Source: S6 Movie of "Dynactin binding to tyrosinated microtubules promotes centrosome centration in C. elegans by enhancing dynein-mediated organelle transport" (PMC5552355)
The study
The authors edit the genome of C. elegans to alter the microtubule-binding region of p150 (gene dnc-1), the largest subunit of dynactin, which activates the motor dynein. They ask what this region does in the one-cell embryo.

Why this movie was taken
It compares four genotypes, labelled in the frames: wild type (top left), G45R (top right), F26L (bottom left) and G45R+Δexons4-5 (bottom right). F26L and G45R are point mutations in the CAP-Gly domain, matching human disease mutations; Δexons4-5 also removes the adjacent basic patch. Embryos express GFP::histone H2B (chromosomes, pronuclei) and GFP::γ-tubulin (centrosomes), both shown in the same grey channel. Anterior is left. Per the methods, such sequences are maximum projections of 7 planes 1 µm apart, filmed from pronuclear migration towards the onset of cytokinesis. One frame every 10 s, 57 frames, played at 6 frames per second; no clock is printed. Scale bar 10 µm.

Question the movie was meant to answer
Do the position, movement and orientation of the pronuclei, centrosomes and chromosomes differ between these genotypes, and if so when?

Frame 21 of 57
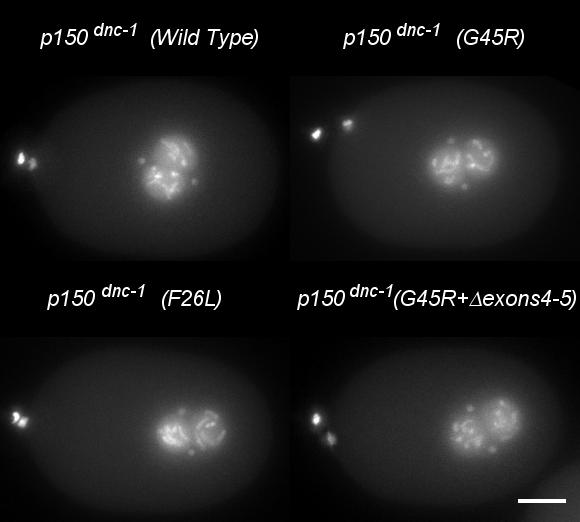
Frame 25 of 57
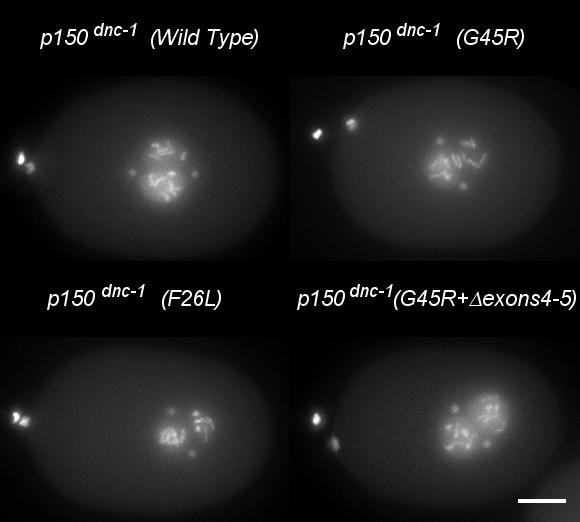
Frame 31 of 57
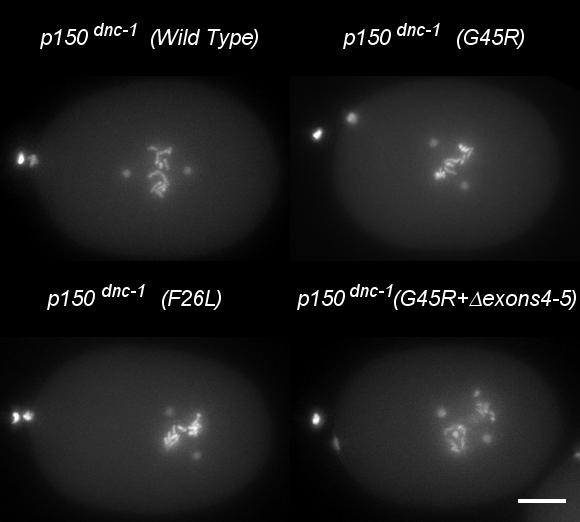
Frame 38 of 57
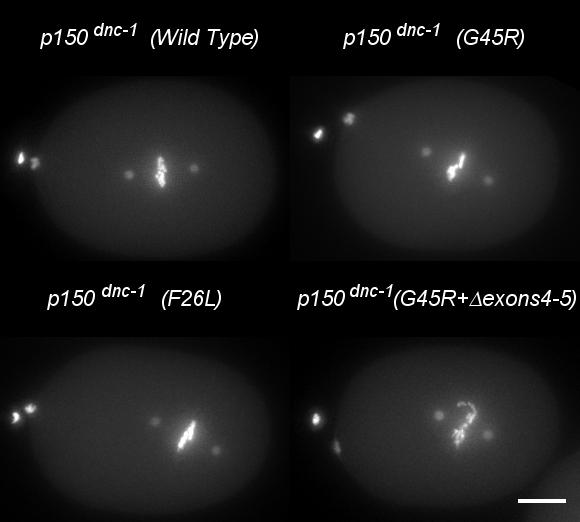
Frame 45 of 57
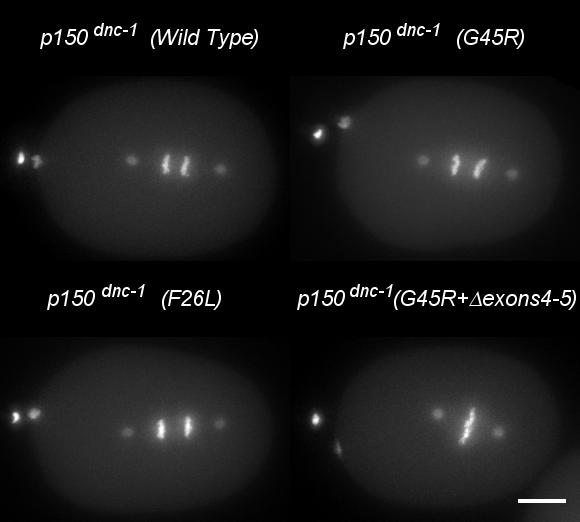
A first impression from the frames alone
Spindle alignment is rescued quickly during mitosis, when turning becomes faster than in prophase. Seen: the axes of G45R and F26L change by only 10-15° before mitosis, then swing from above 50° to within 10° of the long axis between frames 31 and 42, as the spindles lengthen. Inference: a second, mitotic alignment process tolerates altered p150, perhaps rising cortical pulling, shape guidance of a longer spindle, or freedom from the bulky pronuclei after envelope breakdown. The last option is not considered in the notes.

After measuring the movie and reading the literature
Late spindle turning rescues two dynactin mutants
In one embryo each of two worm mutants the cell-division spindle, left crosswise when the nuclei open, turns onto the long axis faster after that than before, which the source paper already reports as recovery; three other perturbed embryos turned at other times.

The cause could not be tested: no movie removes cortical pulling or rounds the embryo, and there is one embryo per genotype in each movie.

Before a worm embryo first divides, the paired pronuclei and their centrosomes normally turn by about 90°, so the spindle forms along the long axis. The first reader saw that in two dynactin mutants this turn largely fails and is made up in mitosis. That is correct in 2 of 2 embryos named. G45R goes from 77° to 62° and F26L from 84° to 72° before the envelopes open; both then turn from 54-58° at frame 31 to 1-2° at frame 41. Speed rises from about 1° or less to just over 5° per 10 s while the spindle lengthens from about 11 to 15 µm. Wild type turns at 5.9° per 10 s before breakdown, so the rescue is fast only against the mutants' own impaired prophase.

Across the 5 perturbed embryos tracked through breakdown, this pattern holds in 2. G45R+Δexons4-5 turns from 80° to 30° before breakdown and then slows. A tubulin-tyrosine mutant speeds up at breakdown and turns steadily. The same mutant depleted of EBP-2 stays near 75° until anaphase, then swings to 20°. In S7, which starts after breakdown, G45R turns late and F26L earlier.

These differences count against single triggers. Envelope opening is neither necessary nor sufficient, though later loss of envelope remnants is not excluded. Length is not sufficient: one embryo reaches 13.7 µm without turning, another turns 20° at constant length, and S7 G45R turns 23° while barely lengthening. My preferred reading, rising cortical pulling in an elongated cell, is therefore held at about 50%. It rests on the paper's evidence that cortical dynein, spindle length and posterior displacement are normal in these mutants. Shape guidance is not separable. Pulling can also misalign spindles, as in zyg-8 embryos.

The recovery is not new. The paper states that orientation recovered during prometaphase in all mutants and plots angles at breakdown and anaphase onset for many embryos. A related nematode likewise starts with a tilted spindle and aligns by the end of metaphase. I viewed Figs 3-5, S6 and S8; the S7 Fig image, which shows this kind of experiment, was not opened because the call budget ran out. What remains is angular speed through time and the varied onset in single embryos: a weak lead that may be ordinary variation.

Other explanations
1. Release when the pronuclear envelopes open (~15%). For: in G45R, F26L and YA/YA (3 of 5) turning is faster after NEBD than before, before anaphase; in YA/YA it rises at once. Against: G45R and F26L lag ~60-100 s; G45R+Δexons4-5 turns before haze loss and slows after; YA/YA+ebp-2(RNAi) waits ~170 s. So permeabilisation is neither necessary nor sufficient, though it may help. PMC8956289 reports lamina depolymerisation with elongation from ~80 s before anaphase and membrane scission after chromosome alignment, so later loss of remnants is not excluded.
2. Shape guidance of a longer spindle without extra cortical pulling (~20%). For: turning is towards the long axis. Against: the same length mismatches listed above. Not separable here.
3. No separate process, only delayed or continuing prophase rotation (~10%). For: YA/YA turns across NEBD with only a moderate change, and wild-type early speed equals mutant late speed. Against: at least five-fold acceleration in G45R and F26L.
4. Tilt in z or whole-cell rotation (~5%). Tilt cannot be excluded from projections, but plates rotate with the centrosomes. Cytokinetic whole-cell rotation (PMC11194556) is unlikely, since the G45R and F26L turns end before furrowing.

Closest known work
Nearest: PMC5552355 (source, opened): same recovery, same alleles, larger n, two time points. Left over: angular speed through time and variation of onset in single embryos.
PMC13712525 (opened, passages): C. inopinata zygotes rotate little, start the spindle at 54.3±25.4° and are aligned by the end of metaphase with longer spindles (17.1 vs 12.1 µm). Same late alignment; different species and cause.
PMC8956289 (opened, passages): cortical pulling, lamina loss and spindle elongation linked before anaphase; no orientation rescue in the passages read.
PMC11194556 (opened, passages): anaphase long-axis alignment by ring-driven cell rotation in AB; different cell and mechanism.
PMC5071606 (opened, passages): metaphase spindle held on axis; no rescue from misalignment.
PMC13340844 (opened, passages): in zyg-8 embryos pulling worsens orientation in anaphase and gpr-1/2(RNAi) rescues it; speaks against pulling always aligning.
PMC5053539 (opened, passages): LIN-5 sites and P1/EMS rotation; no zygote rescue.

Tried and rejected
Early tracker versions lost wild-type and late F26L centrosomes; those stretches were re-seeded or dropped. Wild-type tracking covers f16-42 only. Axis tilt is too small to explain the swing in G45R and F26L. Envelope opening as a necessary or sufficient trigger, and a fixed length threshold, came out against. One script failed on a syntax error and was rerun. My first draft said the S7 G45R turn occurred as the plates part; the plate is still single at f50, so most of the turn precedes separation.

